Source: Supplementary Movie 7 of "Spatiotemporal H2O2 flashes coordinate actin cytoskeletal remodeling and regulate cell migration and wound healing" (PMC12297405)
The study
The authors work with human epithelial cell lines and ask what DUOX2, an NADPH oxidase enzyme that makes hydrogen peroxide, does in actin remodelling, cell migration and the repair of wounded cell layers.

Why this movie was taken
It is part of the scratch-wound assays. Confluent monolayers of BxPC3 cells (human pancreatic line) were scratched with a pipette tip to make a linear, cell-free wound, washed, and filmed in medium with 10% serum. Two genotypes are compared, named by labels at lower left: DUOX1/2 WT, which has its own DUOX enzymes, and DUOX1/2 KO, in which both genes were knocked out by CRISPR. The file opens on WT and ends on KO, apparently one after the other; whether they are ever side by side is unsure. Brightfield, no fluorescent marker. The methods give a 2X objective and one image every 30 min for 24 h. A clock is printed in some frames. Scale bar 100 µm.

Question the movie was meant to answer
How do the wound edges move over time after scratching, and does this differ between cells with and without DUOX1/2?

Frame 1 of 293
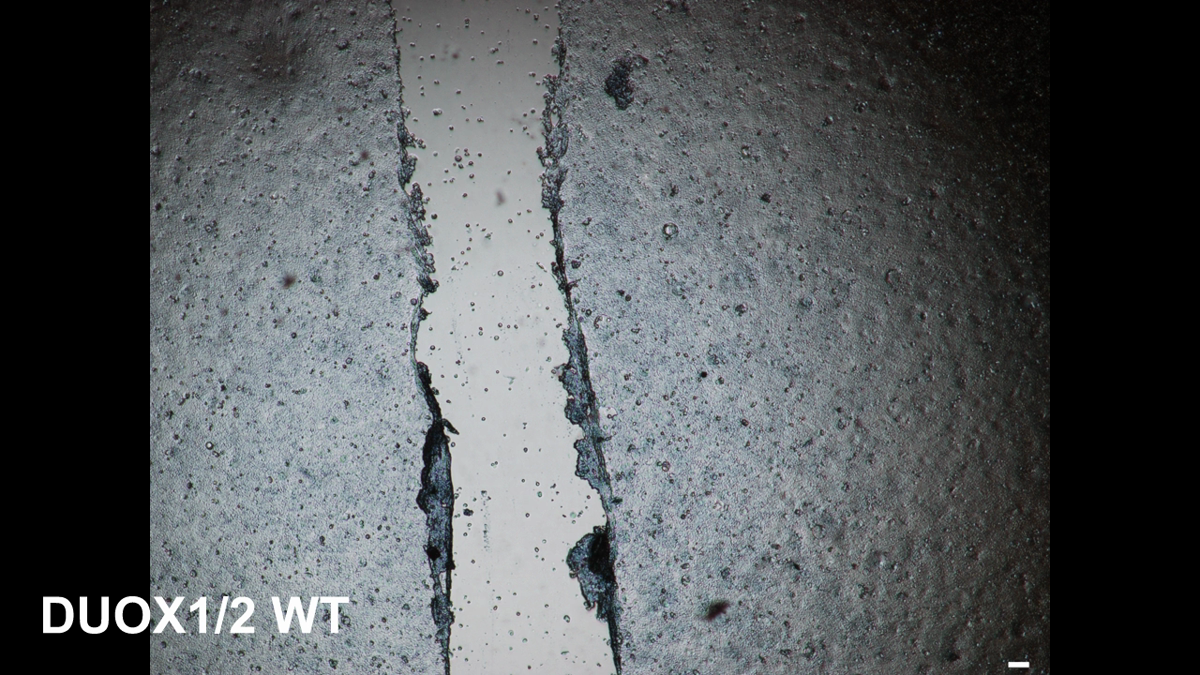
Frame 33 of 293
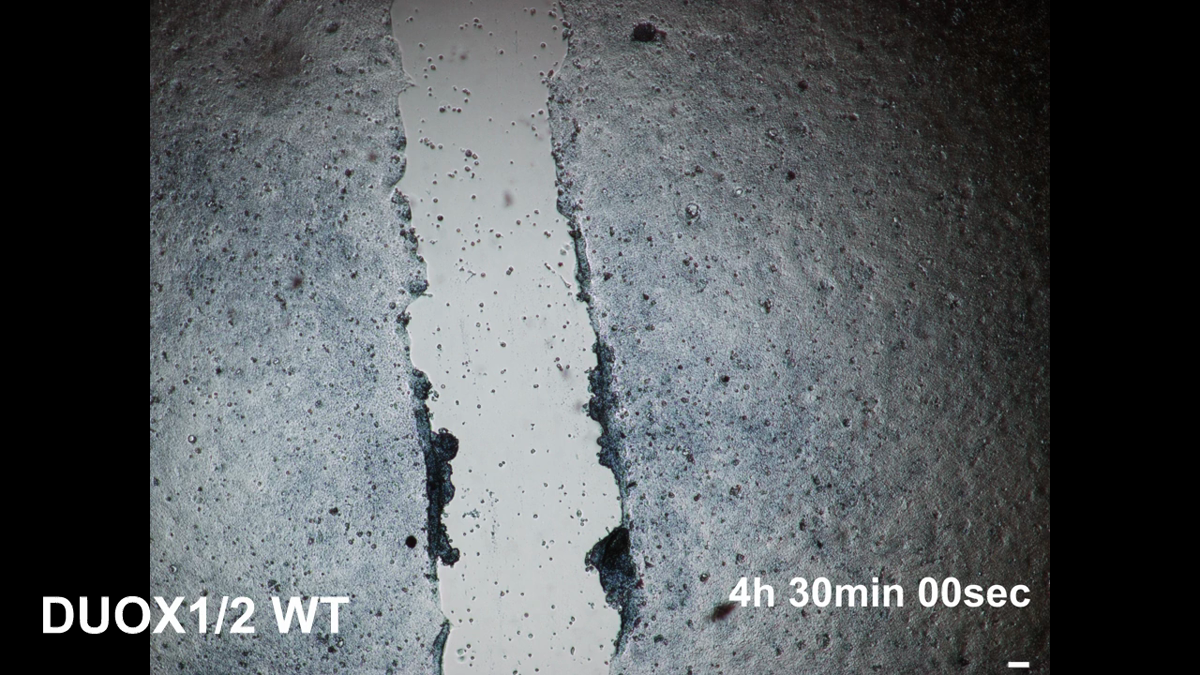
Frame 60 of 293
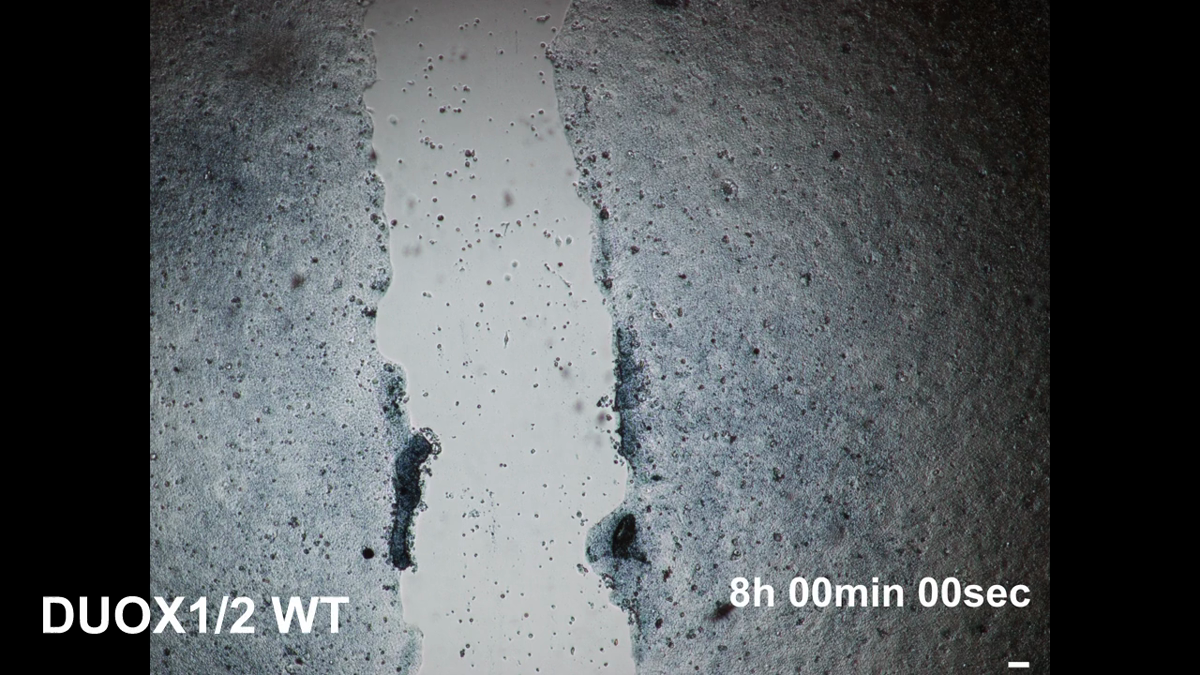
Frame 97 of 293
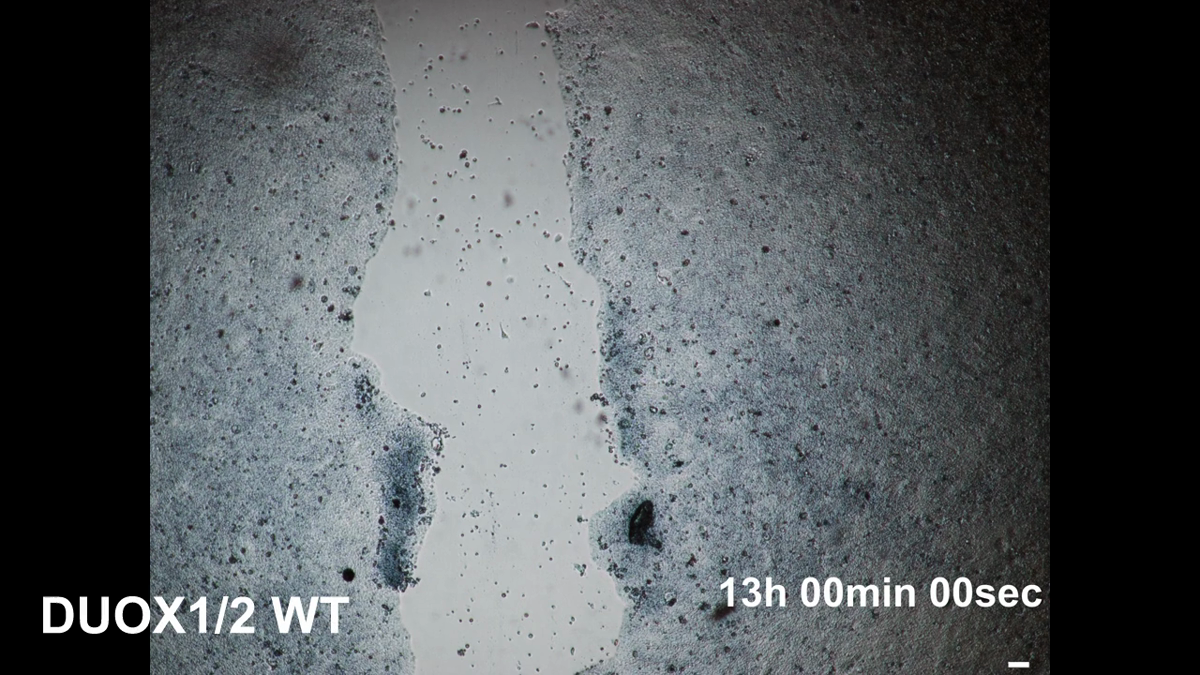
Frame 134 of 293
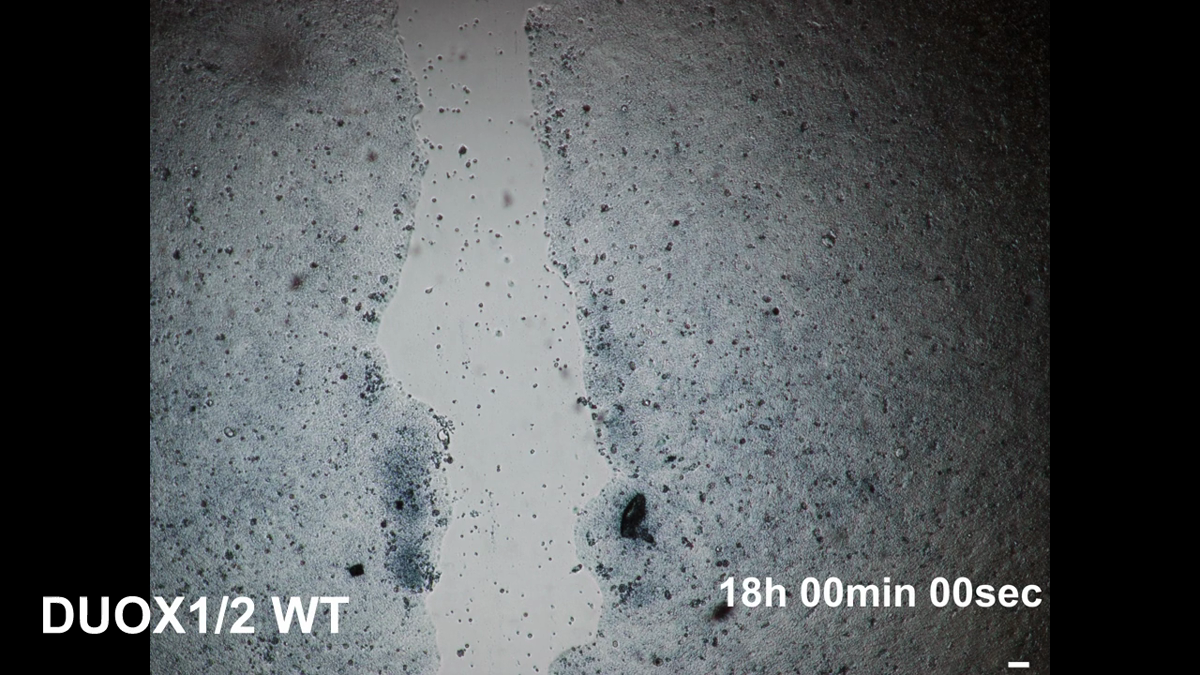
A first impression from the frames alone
The two flanks appear to slide past each other along the wound, with the same handedness in both genotypes. Seen, by rough tracking on the contact sheets: in the knockout, two dark clumps on one flank move along the wound axis by roughly 50-100 µm while a clump near the margin of the other flank moves roughly 70 µm the opposite way. In wild type, the dense flap core and a nearby speck on one flank move along the axis by about 100-150 µm, and a body beside the long flap on the other flank ends displaced the opposite way, though it reversed on the way. Wound tilt explains only part of this. In all cases a flank facing the wound drifts toward its own right as displayed, even though wild type first withdraws and the knockout advances. Known: some cell types show left-right biased flow at edges, from actin chirality. Inference: a tissue-scale chiral shear may be independent of DUOX and superimposed on closure. The notes treated motion only across the wound.

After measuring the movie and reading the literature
Wound flanks slip, but with no fixed handedness
Cell sheets beside scratch wounds do slip lengthwise while retracting or closing, but the direction differs between heights, times and wounds, so a built-in left-right rule is not supported.

A straight wound in a cell sheet should open or close across its width. The first reader thought the two banks also slide along it, each to its own right, with and without DUOX, and suggested handedness from actin.

The evidence against a fixed handedness comes first. The rule holds along the whole near edge for 2 of 6 flanks in three two-flank wounds, and for no wound on both flanks. In wild type all 25 tracked spots near the upper two thirds of the left edge move up, that bank's own left. Even the relative sign fails early: at 6 h left minus right is positive in only 4 of 7 heights. Two wild-type HyPer7 edges in Movie 8 drift net to their own left, one reversing from a slight rightward start. Knockout cells with Yoda1 show little slip: near-edge medians of +5 to +25 µm on the left and -2 to +12 on the right, while closing roughly 200 and 60-160 µm. The drug and the different imaging make these imperfect controls.

What is real is a slip in the knockout. Debris on the plastic shows an early image shift of 12 px right and 5 px up, without rotation, so the reader's raw distances include stage motion. With that removed, by 12 h the left bank has moved about 58 µm down while closing 341 µm; the right bank moved about 14 µm up, and not in its lower part. Near the left edge 56 of 57 tracked spots agree. Left minus right is positive at 7 of 7 heights. Tilt is unlikely to explain it.

In wild type both banks are carried by a broad retraction. The right sheet moves up even more than 900 µm from the wound, unlike a flow confined to the edge. The few clumps the reader followed lay low in the field, where the left bank does move down. Late in the record left minus right is positive at 7 of 7 heights, so the two wounds end with the same relative sign; with two wounds that is a coin toss.

The paper measures front speed and wound width. Its Figs 6 and 7 and Supplementary Fig. 6 show no along-wound measure. Uneven retraction of a tense sheet is known (PMC3167843), and handed cell groups are known in patterned culture (PMC9922260).

My reading is uneven strain and regional flow, about 80%; its cause was not tested. A weak chiral slip keeps about 5%. Many untreated wounds at several orientations would be needed to revive it.

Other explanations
1. Chiral edge flow independent of DUOX (about 5%). For: KO 7/7 bins; WT 7/7 at 19 h. Against: as listed above. Yoda1, and the higher magnification and HyPer7 imaging of Movie 8, make imperfect controls. The deciding test (many untreated wounds at several orientations, actin inhibitors) cannot be run here.
2. Stage shift or rotation (about 1% for relative slip): shift moves both flanks alike; rotation about 0.02°. It does bias raw clump distances.
3. Wound tilt (about 4%): tilt gives opposite signs on opposite flanks, but KO left needs an 8-10° error. Fitted slopes span 0.063-0.103 (about 2°), although the edge fitter was disturbed by debris. Axial motion does not scale with normal motion (62 with 202 µm, 42 with 91).
4. Residual stress from dragging the pipette tip (about 5%, untested): scratch direction not given in the Methods passages read. KO axial motion is about 0 at 3 h and grows with closure, which speaks against quick elastic release.
Remaining 5%: something else.

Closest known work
PMC3167843 (opened, passages): velocimetry of an epithelial sheet retracting after enzymatic denudation. Retraction reaches over 100 µm inward, is density dependent, and displacements further back are highly heterogeneous. Same: tension-driven, uneven sheet retraction. Differs: retraction described as perpendicular to the wound, minutes long; no along-wound sign between two flanks in passages read.
PMC9922260 (opened, passages): actin-dependent chirality of single cells and chiral alignment of groups in rectangular microcultures. Same: the proposed mechanism. Differs: patterned confinement, alignment rather than flank slip.
Abstract only: PMC12387757 (clockwise nuclear rotation in isolated carcinoma-line epithelial cells); PMC12677580, PMC6190404, PMC9585451 (handedness on micropatterns). Duclos 2018 and Wan 2011 seen only as references in a check.
Left as new: only an unreported, variable along-wound slip in these particular wounds.

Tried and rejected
Corrected since the first draft: "left minus right positive in every bin in both wounds" was too strong; it is 4/7 in WT at 6 h and 5/7 to 6/7 away from the edge at 10 h. "Zero" slip in Movie 10 is now "small": spots give left +5 to +25 µm. Movie 8 clip 2 reverses sign with time.
Static label and clock text pulls nearby lower-field tiles towards zero (visible); those areas are excluded in a check.
Phase correlation failed on a library argument. The first KO drift included late steps contaminated by the advancing sheet; only the first 10 steps were kept. Automatic edge positions were spoilt by debris, so positions were set by eye. Movie 10 drift uses 3 early steps only, as later values follow the front; later drift there is unchecked and its scale is assumed equal. WT values after 10 h are less secure because tissue leaves the frame.

